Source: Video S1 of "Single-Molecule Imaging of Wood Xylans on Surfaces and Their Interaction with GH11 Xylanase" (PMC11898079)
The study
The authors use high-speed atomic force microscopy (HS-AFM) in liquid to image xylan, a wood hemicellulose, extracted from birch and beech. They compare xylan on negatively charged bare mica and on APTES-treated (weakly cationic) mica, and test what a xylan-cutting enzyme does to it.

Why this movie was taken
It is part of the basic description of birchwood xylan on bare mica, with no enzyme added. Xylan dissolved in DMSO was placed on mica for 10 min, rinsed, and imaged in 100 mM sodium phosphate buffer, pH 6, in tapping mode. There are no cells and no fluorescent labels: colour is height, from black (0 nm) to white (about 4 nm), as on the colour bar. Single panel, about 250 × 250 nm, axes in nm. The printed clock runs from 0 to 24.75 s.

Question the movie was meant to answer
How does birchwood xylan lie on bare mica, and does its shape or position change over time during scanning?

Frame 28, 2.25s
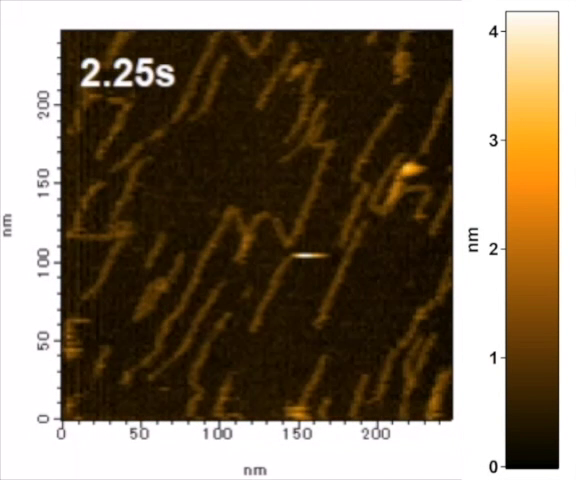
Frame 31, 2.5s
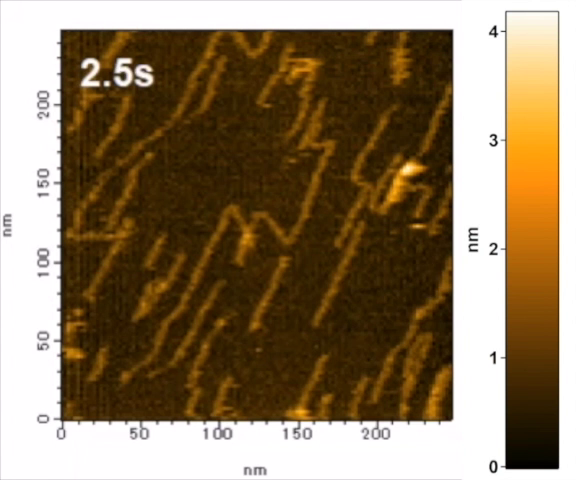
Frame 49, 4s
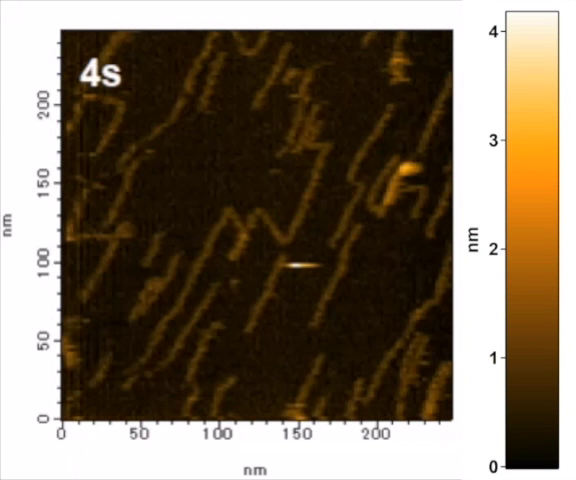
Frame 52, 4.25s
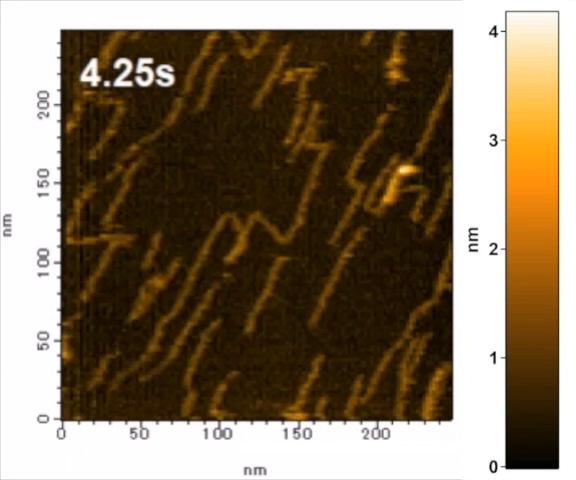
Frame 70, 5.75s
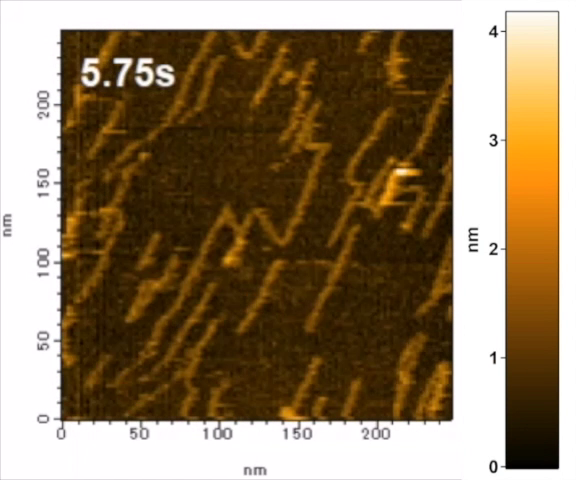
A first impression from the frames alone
A bend glides twice by about 10 nm in the same direction, with its limbs keeping their directions. Frames: the V moves about 9 nm near 2 s and about 10 nm between 8.5 and 8.75 s, both times down into the field, while the neighbouring straight strand stays put; the second position lasts. Inference: a connecting limb between two steep tracks can glide along them with no change in contour length, because one steep limb shortens as the other lengthens. That would be a cheap way for a pinned chain to move, like a travelling kink, without whole-chain detachment. The equal direction of both steps also raises the possibility of a push along the slow scan axis.

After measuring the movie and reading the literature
A xylan chain's bend slides along mica
In one wood-xylan chain, a V-shaped bend jumped about 10 nm along the direction of its straight arm with no detectable change in total length, while neighbouring chains stayed still; this is one well-measured event, and whether the scanning tip caused it is unknown.

What cannot be tested comes first. The movie has no reversed scan and no change of tapping force, so it cannot say whether the tip caused the motion. Only one of the two reported steps is fully inside the field.

Xylan chains on bare mica lie mostly parallel, and a few form zigzags that cross between parallel tracks. One V at the top edge moves. After registration, its vertex enters over frames 22-28, in two images rather than one, then rests for about 6 s with 0.9 nm scatter. Between frames 103 and 106 it jumps about 9.6 nm down and stays there to at least frame 166. Two estimates of the displacement give 9.7 and 12 nm, along the common strand axis. The other zigzag tracked, the central M, does not move, so drift and splicing are excluded.

The first reader's key test was length conservation. On the uncropped field, a trace between fixed levels on the two arms measures 64.6 nm before and 64.4 nm after; well-connected traces give 63.2 (n=6) and 63.6 (n=12). Before the step the apex sits at the image edge, and only two of those six traces lie wholly inside, at 62.5 and 60.7 nm. Conservation within about 3 nm is therefore supported, not proven. An earlier extrapolation (31.8 against 27.5 nm for the middle limb) disagreed, but used a short curved stretch.

One part of the description fails. The right arm extends along its own line, but the left limb turns from about 117 to 137 degrees and comes to lie over a neighbouring chain's tip. The event is a shift plus a rotation. That the contact holds it there is inference from one event.

Frames caught during stage moves show the slow scan running bottom to top. Both steps go down, so a simple push along that trace is unlikely. Fast-axis taps, fly-back drag and tip-assisted release remain open.

By eye, a connecting limb also shifts or shortens in two of three other movies: S2 and S5, where enzyme is present and gaps allow two molecules. S4 showed no such motif in sampled frames.

The authors already say that segments move in Videos S1 and S2, probably because of the tip, and Figure 1a shows this V without motion. The nearest outside paper opened, on rubber chains on mica, reports mobile and pinned segments. What is left as new is the measured step of one bend: a modest case of a known kind.

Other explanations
1. Tip contribution, about 0.5, overlaps with the above. The authors consider it probable for segment motion in general. Slow scan runs bottom to top: in frames 169 and 223 the bottom rows are unmoved while upper rows are not, and in 190 the shift grows upward from 0 to 52 nm. Both steps go down, so a direct push along the slow-scan trace is disfavoured. Fast-axis taps, fly-back drag or tip-assisted release are untested.
2. Drift or splice: rejected; neighbours and the M stay put and stage moves come later.
3. Whole-chain reptation: chain ends are not followed, untested, about 0.15.
4. Two overlapping molecules rather than one zigzag: not excluded, about 0.1. The limb after the step overlaps a neighbour, which can also bias the length trace.

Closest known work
PMC11898079 (source, opened): reports generic segment motion in this movie, probably tip-related. New here: the size, direction, timing and approximate length conservation of one bend's step.
PMC6143511 (opened, passages only): nearest outside paper; video AFM of single synthetic rubber chains on mica in organic solvent, segment diffusion 0.1-33 nm2/s and pinned points. Same: mobile segments between anchored ones. Differs: polymer and liquid; the passages read describe no bend moving along a fixed axis.
PMC11476711 (search opening only, not opened): amyloid fibrils aligned to the mica lattice.
From memory, not found in the search: Kumaki and co-workers on reptation-like motion of single chains on mica. It could anticipate this.

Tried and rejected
Component-based vertex tracker locked on to the left strand; replaced, with the same method applied to the M control. Pre-step apex extrapolated from a short curved stretch gave a middle limb of 31.8 nm against 27.5 after, and apex shift (-10.9,-18.6) against vertex (-4.5,-8.6): taken at face value this is against length exchange; I judged it unreliable and replaced it with the full-field trace, which is itself edge-limited. After-step arm angles in a check (80 degrees) are contaminated by the neighbouring strand. The idea that step 2 happened during the scan of frame 103 was dropped, because Figure 1a shows the apex at the edge before the step. A check missed the S5 bend; a check shows it.

